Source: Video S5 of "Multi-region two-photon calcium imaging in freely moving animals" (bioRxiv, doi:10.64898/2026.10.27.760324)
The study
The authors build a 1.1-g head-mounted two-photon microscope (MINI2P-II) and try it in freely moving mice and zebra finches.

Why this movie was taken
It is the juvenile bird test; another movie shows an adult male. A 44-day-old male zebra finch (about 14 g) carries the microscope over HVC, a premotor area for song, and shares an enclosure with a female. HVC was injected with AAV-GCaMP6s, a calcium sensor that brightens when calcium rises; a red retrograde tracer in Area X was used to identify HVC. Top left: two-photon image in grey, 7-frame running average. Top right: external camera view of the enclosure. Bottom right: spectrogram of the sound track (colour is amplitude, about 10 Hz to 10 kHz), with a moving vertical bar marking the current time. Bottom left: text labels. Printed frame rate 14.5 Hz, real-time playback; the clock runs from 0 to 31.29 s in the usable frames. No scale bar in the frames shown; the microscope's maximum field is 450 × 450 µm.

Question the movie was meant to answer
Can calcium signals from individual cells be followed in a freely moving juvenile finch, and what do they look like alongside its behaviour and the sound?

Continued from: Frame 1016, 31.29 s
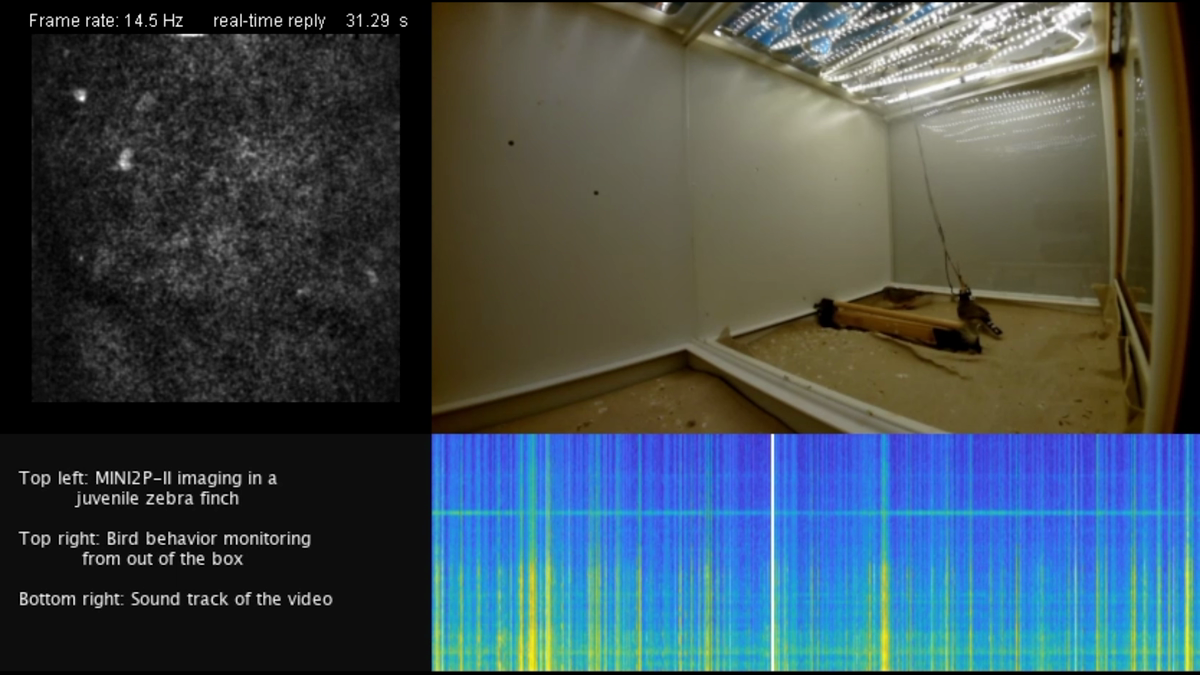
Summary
HVC neurons help time song by driving RA and Area X. GCaMP6s reports their spiking here as slow calcium rises. One neuron dominates: its soma and branching dendrites light together, probably when spike bursts carry calcium entry into the dendrites. Its dendrites peak at about 0.5 s, stay dark until about 9.8 s, then peak at 11.0 s (a two-wave event), 14.4, 16.8 (weaker), 19.0 and 22.8 s, with a still weaker rise at 25.8 s. Each time the dendrites darken well before the soma, as expected if thin branches clear calcium faster, though small depth shifts may add to some fades. Nearly every rise accompanies a bout of the male's own movement: shifting to the perch at the start, hopping onto it at 11.0 s, leaping off by 14.3 s, later lunges and a turn at 25–25.7 s. The neuron is quiet when he is still, as from about 3 to 9.5 s and after 27 s. A nearby pair of spots, one cell or two, rises on its own schedule, notably near 9.9, 12.1, 13.0 and 25.2 s, and a lower-middle soma near 9.9 and 18.7 s. Most of the field stays dim.

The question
The movie answers it largely for single-cell tracking and only partly for behaviour and sound. The main neuron and the pair keep their positions from 0.00 to 31.29 s, including through hops, and the same dendritic tree reappears at 0.42, 10.43, 14.35 and 22.75 s. Signals are large and differ between cells: at 9.80 s the pair is bright before the neuron's tree fills, and at 22.75 s the reverse holds. Alongside behaviour, the neuron's dendritic signal follows the male's movement closely (correlation about 0.8 at near-zero lag, against about 0.4 for the other bird's), while the pair, the ring-like soma and the rest of the field do not share that timing, which argues against a simple motion artefact. Display saturation, the running average and possible depth shifts limit amplitude and the order of calcium and movement. The sound shows scattered broadband bursts and no song-like run; calls cannot be separated from noise, so a relation to song or calling remains untested.

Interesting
1. One HVC neuron is active with the male's movement outside song. All nine clear bouts of his movement have a dendritic peak within about 0.4 s, larger with hops and lunges than with leaning or turning. Hops or quick moves by the other bird alone, at 2.6, 7.2 and 27.2 s, bring none, though two small peaks, at 12.4 and 16.0 s, come without a bout of his. At 22 s calcium rises before he moves, so preparation or arousal is more likely than feedback. Hop- and peck-related firing is known in juvenile finches in AId, a neighbouring motor region (PMC7396810), and juvenile locomotion affects song learning and new-neuron numbers in HVC (PMC9187677); whether this cell links the two is a guess. Confidence in the coincidence is high for this cell and recording, low for its cause and generality. Test with head accelerometry, unaveraged imaging, a calcium-insensitive reference signal, more cells and noradrenergic or cholinergic block.

2. Much of the same dendritic tree lights in every large event, and less of it in weak ones. In cortical neurons such widespread dendritic signals go with high-frequency bursts or strong dendritic input (PMC6974354), and here they could influence plasticity during song learning. I am confident of the repeated pattern, but not of its mechanism or role. Test with faster imaging, dendritic calcium-channel block, and tracer-based cell identification.

3. Each of the pair's four largest rises is followed within about 0.3–0.7 s by some rise in the neuron, full or weak, yet the neuron's events at 0.5, 16.8 and 19.0 s need no strong pair rise. Loosely shared input is possible; a direct connection is unsupported, and confidence is low. Test with many events, lagged correlation against shuffled data, depth-shift controls, and single-cell stimulation.

